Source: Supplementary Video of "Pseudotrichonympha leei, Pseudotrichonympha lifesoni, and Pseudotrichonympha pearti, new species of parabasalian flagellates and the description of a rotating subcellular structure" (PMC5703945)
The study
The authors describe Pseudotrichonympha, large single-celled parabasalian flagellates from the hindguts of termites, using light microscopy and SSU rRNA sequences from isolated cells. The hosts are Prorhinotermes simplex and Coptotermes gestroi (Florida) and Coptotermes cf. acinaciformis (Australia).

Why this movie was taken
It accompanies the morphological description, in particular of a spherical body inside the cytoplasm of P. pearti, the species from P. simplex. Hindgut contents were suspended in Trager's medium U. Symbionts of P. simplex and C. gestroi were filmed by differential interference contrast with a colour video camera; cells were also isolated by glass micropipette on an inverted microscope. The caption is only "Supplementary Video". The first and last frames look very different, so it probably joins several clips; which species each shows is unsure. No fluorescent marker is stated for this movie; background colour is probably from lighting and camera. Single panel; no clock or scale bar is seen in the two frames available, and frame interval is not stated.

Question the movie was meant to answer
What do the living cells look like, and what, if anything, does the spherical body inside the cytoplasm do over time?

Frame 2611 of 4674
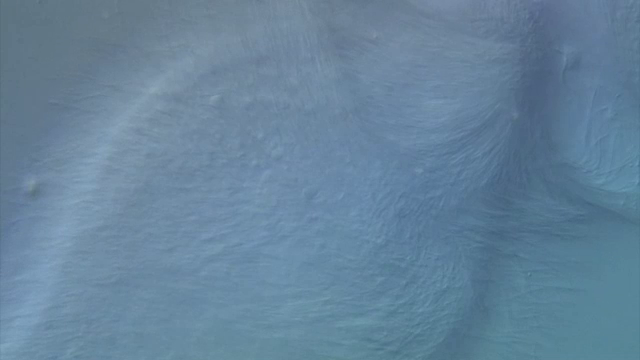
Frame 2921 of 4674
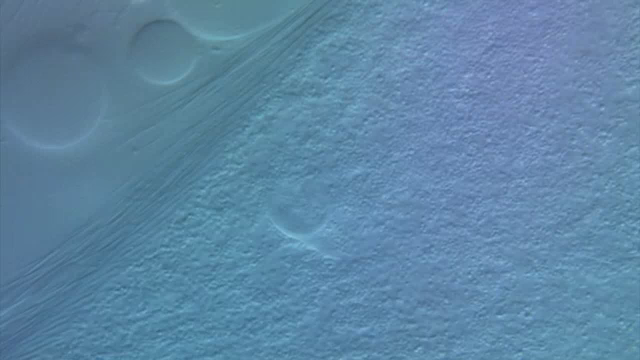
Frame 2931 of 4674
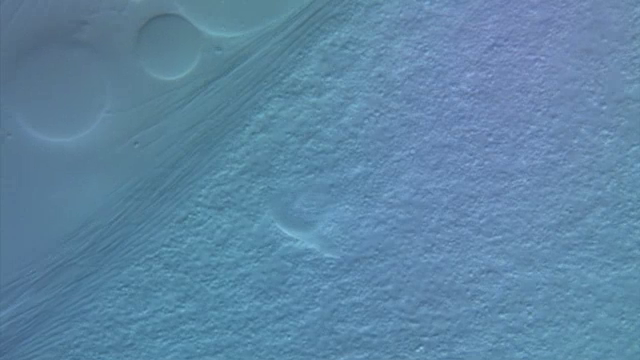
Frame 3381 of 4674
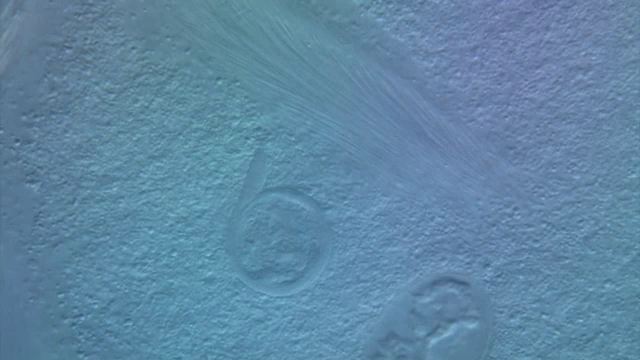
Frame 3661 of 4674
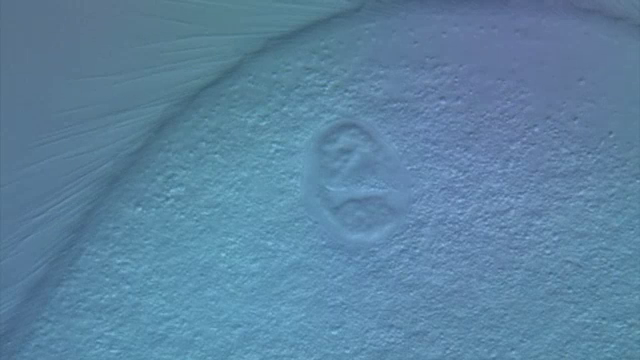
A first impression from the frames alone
The tail leaves the sheath at a tangent, in opposite handedness in two cells, which could test whether it sets the direction of rotation. Seen: at 3066 and 3381 the smooth tail runs straight into one side of the sheath, giving the outline of a figure 6. In the other cell (2801 to 2921) a crease leaves the crescent-shaped edge and points the other way round the body. With counterclockwise turning, the core surface beside the tail root in the first cell moves away from the tail tip. Inference: sheath and tail may be one curled fibre or membrane ribbon, such as an axostyle-like bundle, along which motors push the core. If the link is fixed, the second body should turn clockwise in its view, as expected if it is seen from the opposite face. The movie gives no direction for that body, so this is untested.

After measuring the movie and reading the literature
Tail side matches spin direction, two bodies
Inside a termite-gut microbe, a spinning ball with a fixed tail turned counterclockwise in one filmed clip and clockwise in another, and the side the tail leaves from was flipped to match, in the only 2 of 4 bodies where both could be read.

Two tests that the claim needs are missing. In the second body, the tail and the rotation are never measurable in the same focal plane. And only two bodies can be scored, so agreement by chance has even odds.

The rotatosome of Pseudotrichonympha pearti is a ball about 13 um wide that turns inside a smooth sheath, with a stationary rod on one side (paper). The first reader saw the rod leave at a tangent with opposite handedness in two bodies, and predicted that the second should turn the other way.

The geometry holds. In the first body (2945-3381) the tail joins the left side and points up, with the ball on the right when facing the tip. In the second (2625-2929) a tail appears off the equator at the lower left, pointing lower right, with the ball on the left; its length fits the published rod.

The predicted direction was found. The first core turns counterclockwise by 28 degrees per 8 frames in 53 of 53 pairs. The second turns clockwise by about 40 degrees: 12 of 17 pairs over an unselected window, beyond the shuffle limit, and 5 of 5 at best focus, a window chosen afterwards. Single pairs do peak the other way, longer lags mostly fail, and one of nine centre offsets gives a negligible peak. If the axis is the same in all planes, the surface beside the root runs from tail tip towards root in 2 of 2 bodies.

Two more bodies turn but cannot be scored. One is counterclockwise with no readable tail, 16 of 16 pairs. One is clockwise with a teardrop outline, and one reading of its tail would break the rule. The clips look like different cells, but this is not established. A near-full turn between the available frames is unlikely, yet cannot be formally excluded.

A single chiral structure seen from opposite faces is the simplest reading, and it is inference. Mechanism is untested: a curled fibre with motors, inflow along the rod and a trailing wake all give the same sign, and nothing here identifies filaments.

Much is anticipated. The paper says the rod's side depends on viewing angle and that material streams along it to the outer layer and turns with the rotation. It states no direction or comparison between cells, and Fig 3 shows the rod in one body. What is new is small: measured, mirror-matched directions in two bodies. Scoring tail side and direction in many cells at full frame rate would decide it.

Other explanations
1) Coincidence: rotation sense not tied to tail side. For: n = 2, 50% chance, and body 4 may be a counterexample. Against: only the paper's qualitative streaming account. About 0.35.
2) As mechanism for a real relation: flow along the rod drags the core, or the turning core leaves the rod as a wake, rather than motors on a curled fibre. For: streaming described in the paper; rod stationary. Against: rod straight and smooth in all planes, not decisive. Same sign, so not separable here. About 0.35 given a real relation.
3) Frame aliasing: only every 8th frame is available, no full-rate file exists, so -28 could be +332 and lag checks cannot exclude it. Against: sharp texture and smooth per-pair rates. About 5%.
4) Body 2's crease is only the grazing edge of the sheath. Against: it projects beyond the arc with a notch and has the rod's length. About 7%.
5) Mirrored clip: body 1 has the same orientation as Fig 3B; a mirror of body 2 would flip tail and turning together and leave the relation unchanged.

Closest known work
Nearest, opened: PMC5703945 (source). Same: structure, rod, view-dependent side, streaming that turns with the rotation. Left as new: measured opposite directions in two bodies and their match to tail side. PMC12387757 (opened in part): nucleus of isolated epithelial cells always turns clockwise, driven by concentric actomyosin; also links chirality to a rotating internal body, but an animal cell with no tail. PMC8012604 (opened in part): only cites Tamm and Tamm 1976 (rotary movements in termite flagellates) and D'Ambrosio 1999 (axostyle-based rotary motor); those were not read. PMC3601090: opening seen in search, not opened. A search for 'rotatosome' gave no results; a longer query found only the source as relevant.

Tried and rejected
Automatic circle fitting wandered, so fixed hand-read centres with an offset test were used. Three filters gave the same sign at lag 1; for body 2, lags 2-3 mostly fail, though a constant-speed fit over 2697-2737 gives +42 over the best opposite sign (0.56 against 0.14). Lag 3 for body 1 is -122 in the raw filter, against -86 in the other two. Measuring rotation of body 2 in its tail planes failed. Tail side of body 4 was abandoned as ambiguous. Rotation of body 5 was not resolved. A shear-with-radius argument against aliasing was dropped, because the static surround biases rim values.

